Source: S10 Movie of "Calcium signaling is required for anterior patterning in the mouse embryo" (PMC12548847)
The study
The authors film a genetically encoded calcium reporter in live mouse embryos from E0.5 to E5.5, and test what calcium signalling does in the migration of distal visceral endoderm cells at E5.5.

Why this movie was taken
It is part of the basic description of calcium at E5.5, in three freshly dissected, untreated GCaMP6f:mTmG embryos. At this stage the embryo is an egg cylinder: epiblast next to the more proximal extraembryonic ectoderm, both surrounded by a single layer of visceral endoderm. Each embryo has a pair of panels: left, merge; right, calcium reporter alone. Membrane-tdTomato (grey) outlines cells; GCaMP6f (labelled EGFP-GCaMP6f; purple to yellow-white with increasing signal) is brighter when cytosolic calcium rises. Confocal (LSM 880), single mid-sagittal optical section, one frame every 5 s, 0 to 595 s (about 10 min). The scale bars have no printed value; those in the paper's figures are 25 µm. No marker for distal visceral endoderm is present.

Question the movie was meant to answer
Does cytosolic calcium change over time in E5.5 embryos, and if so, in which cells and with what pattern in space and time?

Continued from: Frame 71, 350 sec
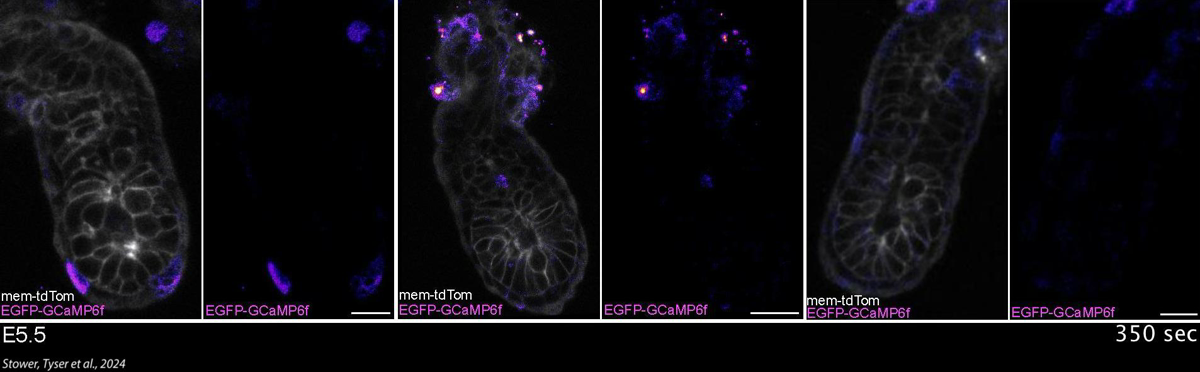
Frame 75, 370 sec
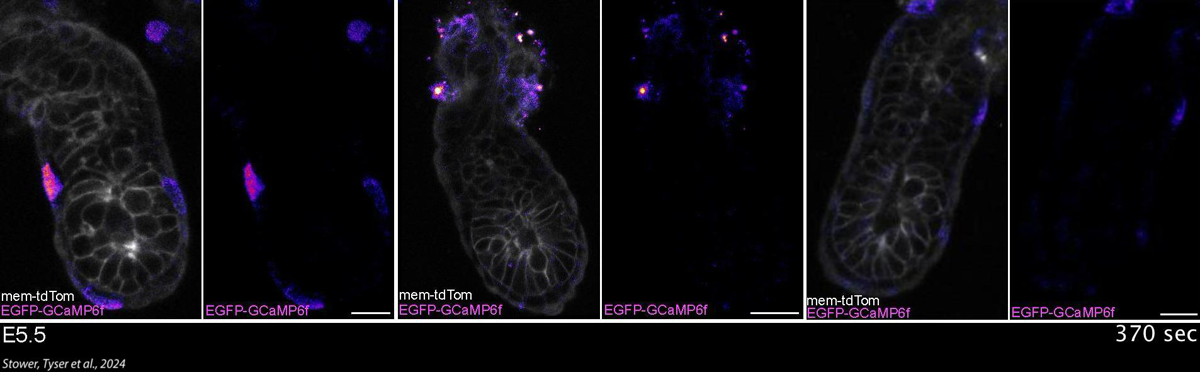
Visceral endoderm in the first embryo is in one of its busiest spells, comparable to that around 160–180 s, with activity moving between adjoining sites on both flanks. On one flank, the distal cell lit at 350 s wanes while endoderm proximal to it, faint at 355 s, lights as a long stretch by 360 s. By 370 s the stretch's distal part has dimmed and its proximal part persists. On the other flank, a distal cell stays lit through 365 s, then nearly clears as adjoining tip endoderm fires. Farther proximally, a site active from 355 s gives way at 370 s to a much stronger rise just proximal to it. That pair has now fired in the same order three times, 10–20 s apart (also from 70 and 195 s), which chance alone explains less easily.

These handovers strengthen the case for gap-junction relay of calcium or IP3. Their opposing directions suggest several local sources, although staggered independent firing remains possible.

In the third embryo, flank endoderm over the extraembryonic ectoderm strengthens from 360 to 370 s. The second embryo's probable extraembryonic ectoderm cell clears by 360 s. Epiblast shows no burst in any embryo.

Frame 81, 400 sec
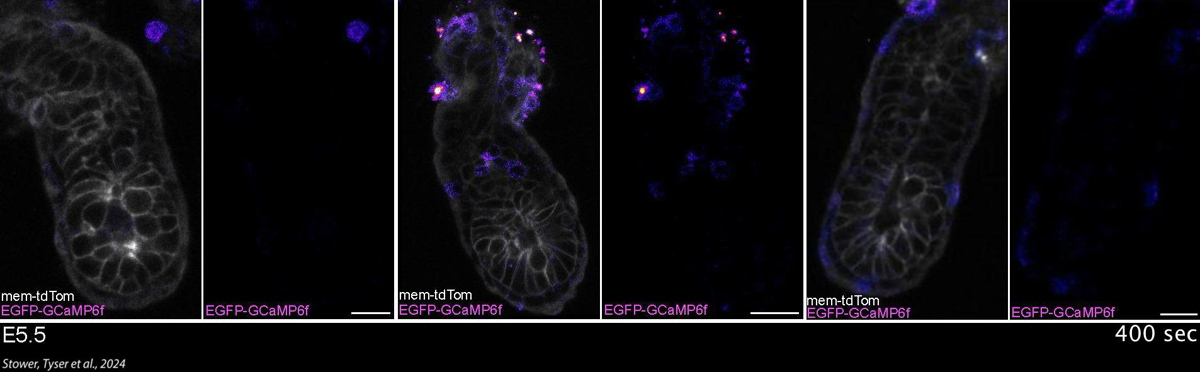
Visceral endoderm in the first embryo falls quiet together after its busy spell, even though its sites had fired separately. The strong flank cell loses most of its signal between 370 and 375 s, then keeps a weak tail to about 385 s, as expected if release stops abruptly and pumps clear what remains. The tip signal moves onto the adjoining distal flank at 375 s and stops there, so any relay is short-range; perhaps the next cells' stores were still refilling.

In the second embryo, probable extraembryonic ectoderm cells now fire as a small cluster: one lights as a ring by 390 s, a nearby one at 395 s, and both are stronger by 400 s, when a separate flank endoderm patch also lights. This recruitment is slower than the epiblast burst, and fits either weak coupling or a shared stimulus.

In the third, the flank signal dims and a more distal patch lights at 380 s alongside the tip. Both fade by 390–395 s, before endoderm on both flanks and near the tip becomes active at 400 s. No epiblast burst recurs.

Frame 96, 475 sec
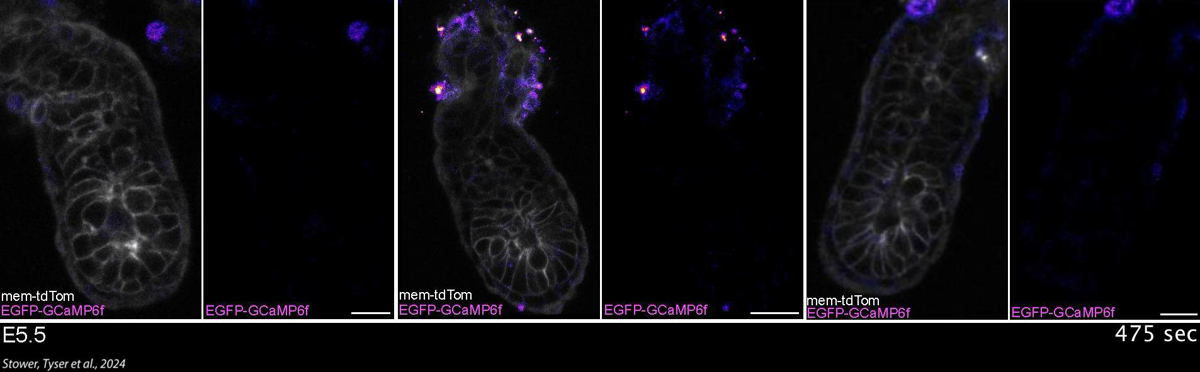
Visceral endoderm cells in the first embryo fire in an order that does not follow a simple cell-to-cell march. A flank cell near the epiblast–extraembryonic boundary lights by 410 s. By 425 s it is weak and a separate, more proximal elongated cell is bright. By 440 s the endoderm between them, with a dark probable nucleus, is strongest, and all clear by 460 s. The middle cell may have been slow to reach its release threshold or still refractory, or a link outside this section may have joined the outer two. Independent firing also fits.

In the second embryo, probable extraembryonic ectoderm activity narrows to one part of the cluster by 410 s, shifts into an adjoining cell by 425 s and fades by 450 s, so this tissue may relay calcium locally too.

In the third, single endoderm sites alternate: one flank at 410 s, the other at 425 s, the tip at 440 s, then near the first site, more weakly, at 450 s. By 475 s only faint proximal flank patches remain. No epiblast burst recurs.

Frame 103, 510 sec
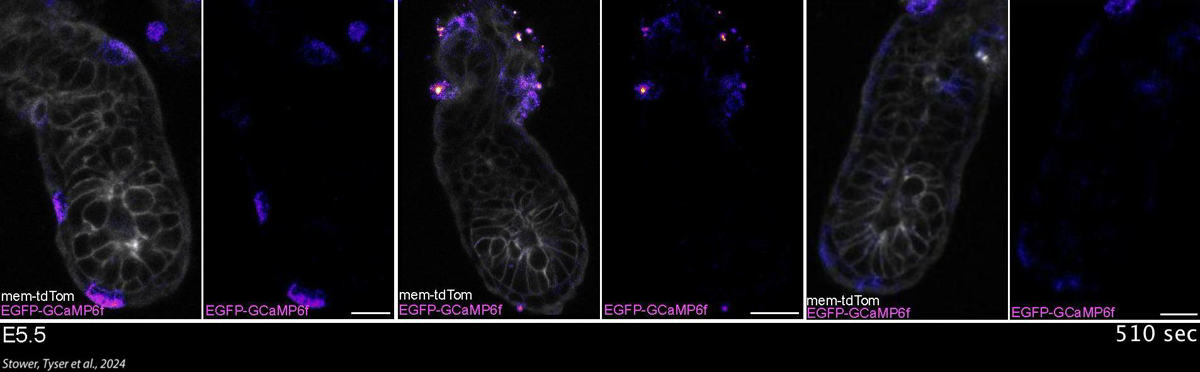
Visceral endoderm cells in the first embryo now show one of the clearest short relays so far, along the flank and away from the tip. Calcium rises first at one spot in a cell beside the epiblast at 480 s and fills the cell by 485 s. By 490 s that cell is dimming and activity stretches proximally, persisting at its far end until 505 s. Such a moving front, with recovery behind it, fits calcium or IP3 crossing gap junctions and triggering release cell by cell. At 510 s endoderm just distal to the starting cell lights. Its 25 s delay suggests weak coupling or a fresh trigger, as the tip fires simultaneously across dark endoderm. A proximal cell also fires abruptly at 505 s and is fading by 510 s.

In the third embryo, proximal flank patches peak at 480 s, then distal flank, tip and probable extraembryonic ectoderm cells are active from 500 s. The second cylinder is quiet, and no epiblast burst recurs.

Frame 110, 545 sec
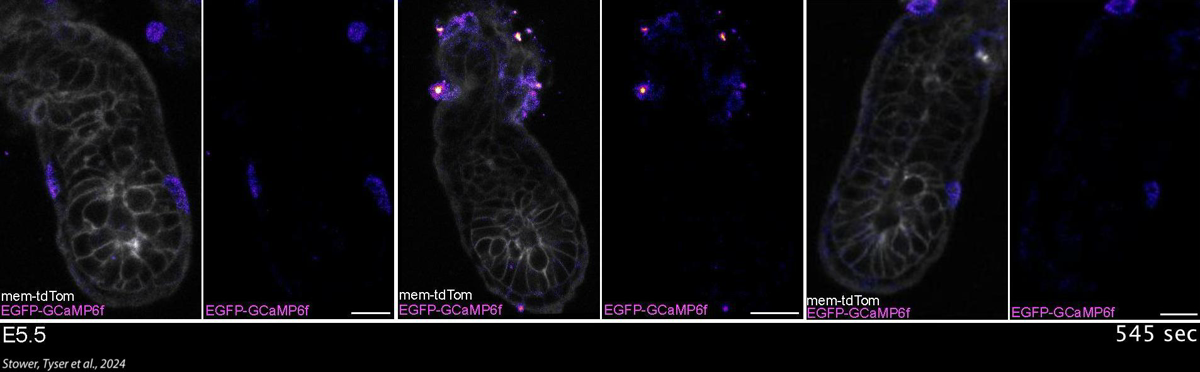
Visceral endoderm cells in the first embryo pass activity from the distal tip to the adjoining flank, with a clear pause at the border. The tip cell stays lit at 510–515 s while the next cell is dark. That neighbour is bright along its whole length by 520 s, remains so to 535 s after the tip cell has faded, and is nearly dark by 540 s. This fits a trigger such as IP3 or calcium crossing gap junctions to reach the neighbour's release threshold, after which its own stores supply the rise; staggered independent firing remains possible.

Farther up that flank, activity extends proximally and weakens at 520 s, clears by 530 s, then returns strongly at 540 s in an overlapping, slightly more proximal site, perhaps a second release. Across the embryo, weak distal-flank activity fades before a separate, more proximal cell rises at 540–545 s, with no continuous relay between them.

In the third embryo, earlier activity wanes before a single boundary-flank endoderm cell fires at 545 s. The second cylinder stays quiet, and no epiblast burst recurs.

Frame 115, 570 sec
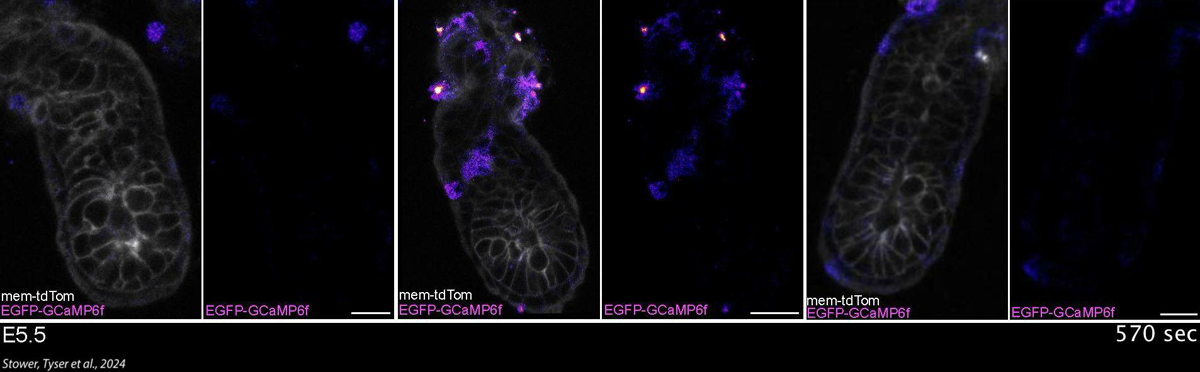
Probable extraembryonic ectoderm cells in the second embryo, quiet since their last cluster, now fire as a larger group that builds over about 15 s. One cell shows a faint ring at 550 s, several neighbours are weakly active by 555 s, and by 565 s the signal is a strong multicellular patch with a thin proximal extension. This gradual recruitment from a single cell fits IP3 or calcium passing through gap junctions, though a shared stimulus such as ATP could also recruit cells at different thresholds. A flank cell, probably endoderm, lights at 565 s and strengthens by 570 s; dark tissue separates it from the patch, so any link between layers is unproven. The epiblast stays dark.

In the first embryo, one flank cell drops from bright to dark between 555 and 560 s. On the other flank, activity reappears distally as a weak stretch at 555 s, then fades. The third embryo's boundary cell clears by 560 s as separate endoderm near the tip fires; a proximal flank patch follows.

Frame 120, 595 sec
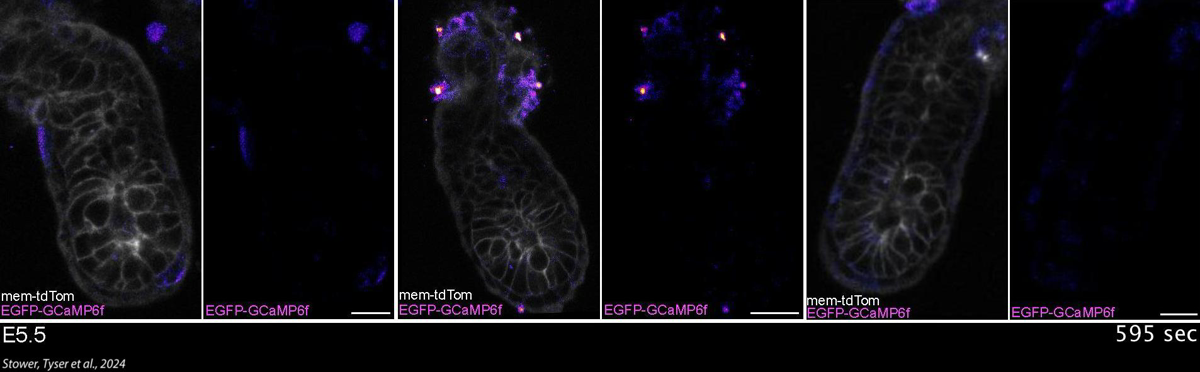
Extraembryonic ectoderm cells, as far as position can identify them, pass activity across the second embryo as the first group recovers. The large patch fades from 575 s; a neighbour, faint at 575 s, becomes a clear ring around its probable nucleus at 580 s. A small cell nearer the epiblast peaks about 585 s and lingers weakly to 595 s. This sequence fits gap-junction relay that dies out after a few cells, though a shared stimulus with staggered thresholds remains possible. The flank cell, at the same site that fired at 85–95, 195 and 400 s, clears by 580 s without visibly recruiting other endoderm.

Visceral endoderm stays locally active elsewhere. In the third embryo, a boundary-flank cell flashes at 575 s and is almost dark by 580 s. In the first, one flank cell fires at 575–580 s, then an elongated cell on the opposite flank and a distal-flank site rise together from 590 s, far apart.

Over ten minutes, endoderm fired most persistently, in scattered transients and short apparent relays; the only collective epiblast event was one brief burst, with one probable epiblast cell also high in the first minute.

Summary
The visceral endoderm of these E5.5 embryos is excitable: its cells stay near baseline, then raise cytosolic calcium for about 5–30 s and clear it. Fast rises fit store release through IP3 receptors followed by pumping, though the movie does not test the source. In the first and third embryos, endoderm fired at scattered sites throughout; the first also had lulls (about 120–130, 315–325 and 390–405 s). Some activity shifted into adjoining endoderm. In the first embryo, a distal-flank pair lit in the same order at 45–60, 145–155 and 345–350 s, and a pair farther up the opposite flank at 70–90, 195–205 and 355–370 s. Repetition makes short relays likelier than staggered independent firing, but does not identify gap junctions. In the second embryo's section, endoderm activity was almost confined to one flank cell (85–95, 195–205, 400–405 and 565–575 s), while its probable extraembryonic ectoderm fired as single cells and clusters (390–435 and 550–580 s). Epiblast was mostly silent, except in the third embryo: one probable epiblast cell beside the cavity stayed high until 60 s, and a block on one side of the cavity lit within about 10 s from 220 s and had mostly cleared by 240 s. Outer tissue outlines changed little, so these signals mainly report calcium.

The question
Yes, cytosolic calcium changes over time; the movie answers that clearly. It answers which cells and what pattern only partly. Visceral endoderm is the most persistent source: different sites are lit at 175, 400 and 595 s. Activity is local and asynchronous, with no obvious rhythm and no wave sweeping the embryo. Probable extraembryonic ectoderm also fires (second embryo, 400 s), and epiblast fired as a group once (third embryo, 220–240 s). Three embryos, one optical section each and ten minutes cannot establish frequencies, prove relay or exclude waves outside the plane. Without a marker, distal visceral endoderm cannot be assigned.

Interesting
1. Third-embryo epiblast fired as a one-sided block, and an outer cell beside it, probably endoderm, lit 5 s earlier while the epiblast was at baseline. In another film from this study (S14), a visceral endoderm cell likewise lights about 10 s before a neighbouring epiblast block. Endoderm may trigger collective epiblast release. The order is clear; the cause is not, and one early wedge was brightest at its apex, away from the endoderm. Fast volumetric imaging, with uncaging of IP3 in single endoderm cells and gap-junction or purinergic block, would test this.

2. Endoderm relays ran in opposing directions, stopped after a few cells, and reused the same cell pairs with variable delays. Weak coupling or refractory stores could keep signals local. In the adult mouse cochlea, calcium waves cross gap junctions without extracellular ATP (PMC6312409); whether this endoderm does the same is untested. I am fairly confident in the sequences, less in coupling. Compare neighbour-firing statistics with shuffled data, with and without connexin inhibition.

3. The third embryo's cavity narrows to roughly a third of its mid-width over ten minutes. Narrowing is already under way by 160 s, before the epiblast burst, so the burst did not start it. Epiblast apices may be closing, or fluid leaving, after dissection. Confidence in the cause is low, because focal drift could contribute. Three-dimensional lumen volume, tracked alongside calcium, would decide.

